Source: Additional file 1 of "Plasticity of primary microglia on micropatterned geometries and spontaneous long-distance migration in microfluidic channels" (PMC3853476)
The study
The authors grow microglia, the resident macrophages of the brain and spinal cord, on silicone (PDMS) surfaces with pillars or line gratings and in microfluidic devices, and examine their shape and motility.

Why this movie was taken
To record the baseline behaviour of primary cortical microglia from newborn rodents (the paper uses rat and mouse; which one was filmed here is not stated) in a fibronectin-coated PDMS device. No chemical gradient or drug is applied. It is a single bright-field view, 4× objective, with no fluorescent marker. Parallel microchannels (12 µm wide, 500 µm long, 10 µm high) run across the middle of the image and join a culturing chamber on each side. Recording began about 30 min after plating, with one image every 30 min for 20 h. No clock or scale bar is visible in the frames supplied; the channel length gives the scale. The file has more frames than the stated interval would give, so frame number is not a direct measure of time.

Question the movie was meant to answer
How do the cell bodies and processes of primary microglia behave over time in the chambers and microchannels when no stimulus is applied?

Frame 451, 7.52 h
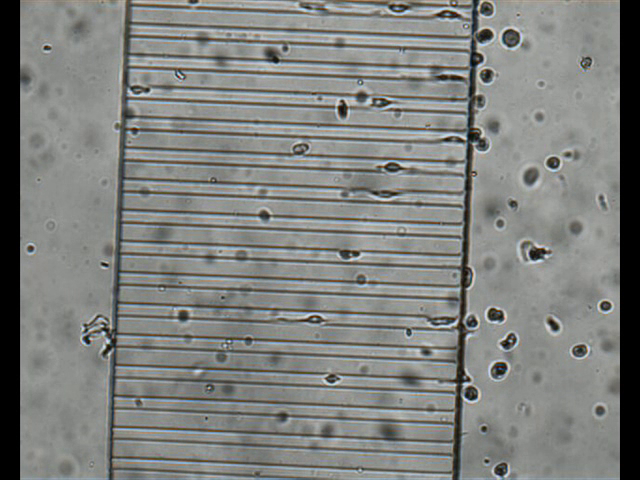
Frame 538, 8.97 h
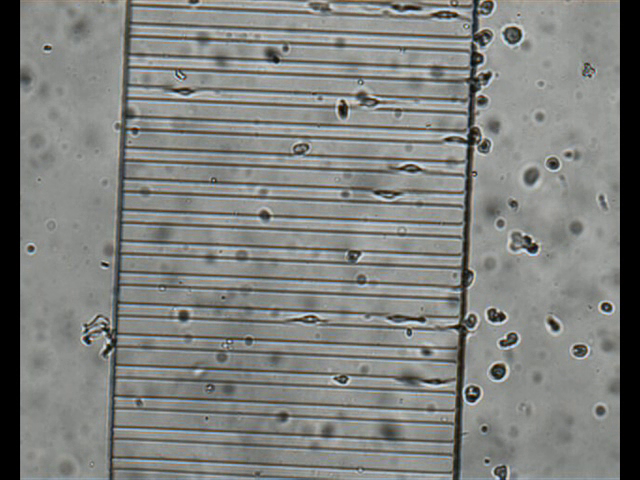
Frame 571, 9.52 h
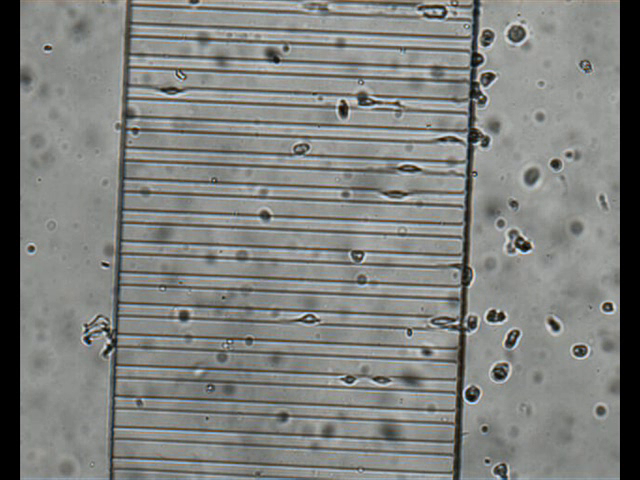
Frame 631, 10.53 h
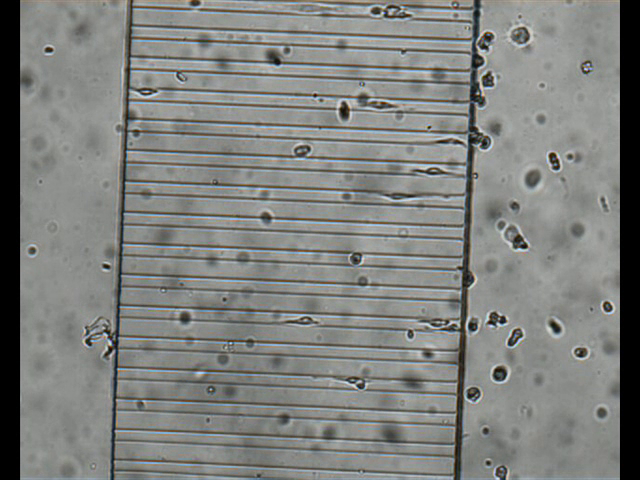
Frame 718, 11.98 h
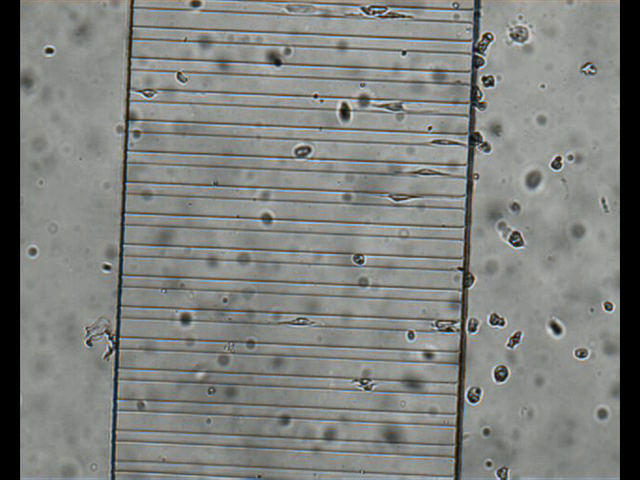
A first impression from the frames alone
Leaving a channel takes longer than travelling along it. Seen: the leader covers most of the channel between about 4.5 and 7.5 h, slows just short of the far mouth, turns back, touches the mouth with its tip by 10.53 h and is fully out only by 14.99 h, then settles beside the exit. The returning upper mid-row cell also stops just inside its own mouth from about 14 h and does not leave. The follower likewise ends near its mouth without emerging. Inference: the loss of sidewall adhesion at the mouth, a corner or a difference in matrix coating may form a barrier to exit. Entry can be much quicker, with at least six cells inside by 1 h.

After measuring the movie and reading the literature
One cell turned back before leaving its channel
The one microglial cell that crossed a whole channel turned back at the far end and took 6.5 hours to get out; three other cells turned back near or left a mouth in ways that differ, and too few cells arrived to say whether channel ends hold cells back.

The first reader saw a microglial cell run nearly the length of a channel in a few hours, then take much longer to get out, and proposed that the mouth is a barrier. The event is real in the one cell that crossed. Whether mouths hold cells back in general cannot be told from this film, and the proposed mechanism is untested.

The evidence against a purely ordinary reading comes first. Of 6 arrivals at a mouth from at least 30 um inside, by 3 cells, 4 ended in a turn, 1 in exit and 1 touched and went back in. At virtual lines in mid-channel, the same set of tracked cells turned in 17 of 89 approaches. Three of the four mouth turns were on the crowded loading side, and the counts are small and not independent.

The file contains 40 distinct images, one per 30 min. I tracked ten cells after drift removal. The leader covered 367 um in 2.5 h, came to 13 um from the far mouth at 7.5 h, went back to 85 um, returned, and was out at 14.0 h, an hour earlier than first reported. Of the 6.5 h, 2.5 h was spent well inside, so part of the delay is a round trip.

The two supporting cells are weak. The mid-row cell neared its mouth but retreated; the follower was still approaching at the end. Four cells that had gone in only a little way left again, one within 0.5 h, but they had made no deep journey. Another stay of 9.5 h just inside a mouth was by such a shallow cell.

Time is a strong confound. Speed fell in 7 of 8 cells with early and late data, also deep in the channels. The two longest standstills, 13.5 and 11 h, were 155 and 235 um from the nearest mouth. Before 12 h, confined spells were commoner near mouths (17/27 against 43/139 windows), while the speed difference has an interval including zero and vanishes without two cells. The slowdown cannot explain the leader's turn at 7.5 h.

My best account, at 60%, is back-and-forth wandering plus a slowdown of unknown cause. A turning cue at the mouth remains possible at 28%. Adhesion, corners and coating cannot be tested in bright field.

The paper describes reversing and exiting cells and Fig 7 shows this leader, but no dwell times; its 11.5 h panel shows the cell still inside. The nearest published idea is turning at a tapered junction in other cells (PMC3112217). What is left as new is one slow far-mouth exit.

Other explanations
1. The mouth as a turning cue or partial barrier (about 28%). For: 4 of 6 deep arrivals turned, the leader while still fast, y=325 at 28-29 and 20-22 um, y=201 at 29 um. Against: only 3 cells; 3 of these turns are at the loading side, where crowding also acts; turns in mid-channel are common; one shallow cell left within one 0.5 h interval. The adhesion, corner or coating mechanism is untested; Fig 6A,B shows an even-looking but noisy coat (3-55 units) and does not compare channel with chamber.
2. Crowding at the loading-side mouths (about 25% as a contributor there). For: packed rounded cells. Against for the leader: no cell is visible at its far mouth.
3. Change of state in the leader (about 35% as a contributor): fast and compact with a dark body in front, later spindle-shaped and slower even 68-85 um inside. One cell; cause and effect cannot be ordered.
4. Swapped identity: two cells overlap at about 4.5 h. This affects which cell began where, not the exit after 5 h.
5. Selection: quick leavers leave few time points, slow ones many, which inflates near-mouth dwell.
6. Splicing, drift, repeated frames: excluded as the cause.
Contributor percentages can overlap with the main explanations.

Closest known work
NEAREST: PMC3112217 (opened): endothelial, epithelial and cancer cells either permeate or turn around at a taper from a 15 to a 4 um channel. Same: turning at a change of geometry. Differs: narrowing, not opening; not microglia. Left as new: a turn at an opening by one microglial cell, with 3 more near-mouth turns by 2 cells.
PMC3853476 (source, opened): reversing, stopping and exiting microglia; no dwell measurement.
PMC6412509 (opened): myoblasts cross PDMS channels without a gradient in 30 min to 6 h; cites a study where few cells exit channels below 6 um. No dwell at mouths found in passages read.
PMC13598255 (opened): Naegleria almost never turn and leave at the channel end; opposite behaviour.
PMC12264731 (opened): entering confinement makes macrophages move persistently; entry, not exit.
PMC8255428 (opened): glioblastoma abstract, not relevant to exit.
Eight searches found no paper on microglial dwell at a channel exit; they cover open PubMed Central titles and abstracts only.

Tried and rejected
Repeated or spliced frames, drift and wall jitter rejected as causes. Tests needed by the claim: dwell near and far at matched times (run, undecided); outcome at mouths against virtual lines (run, favours a mouth effect, 3 cells); unhindered exit by cells that reach a mouth (seen for shallow visitors; not for deep arrivals); dwell with differently shaped mouths and an adhesion or actin reporter (cannot be run on this file). My first draft rated the claim as not supported; the virtual-line test made me change that to cannot tell. Tracks are seeded by eye and refined by local contrast; they follow the visible bands, but the leader's dark body makes its position uncertain by about 10-15 um, and early y=201 and y=325 points are looser, which bears directly on some near-mouth turns. Short visitors were not tracked numerically. A wrong crop was redone.

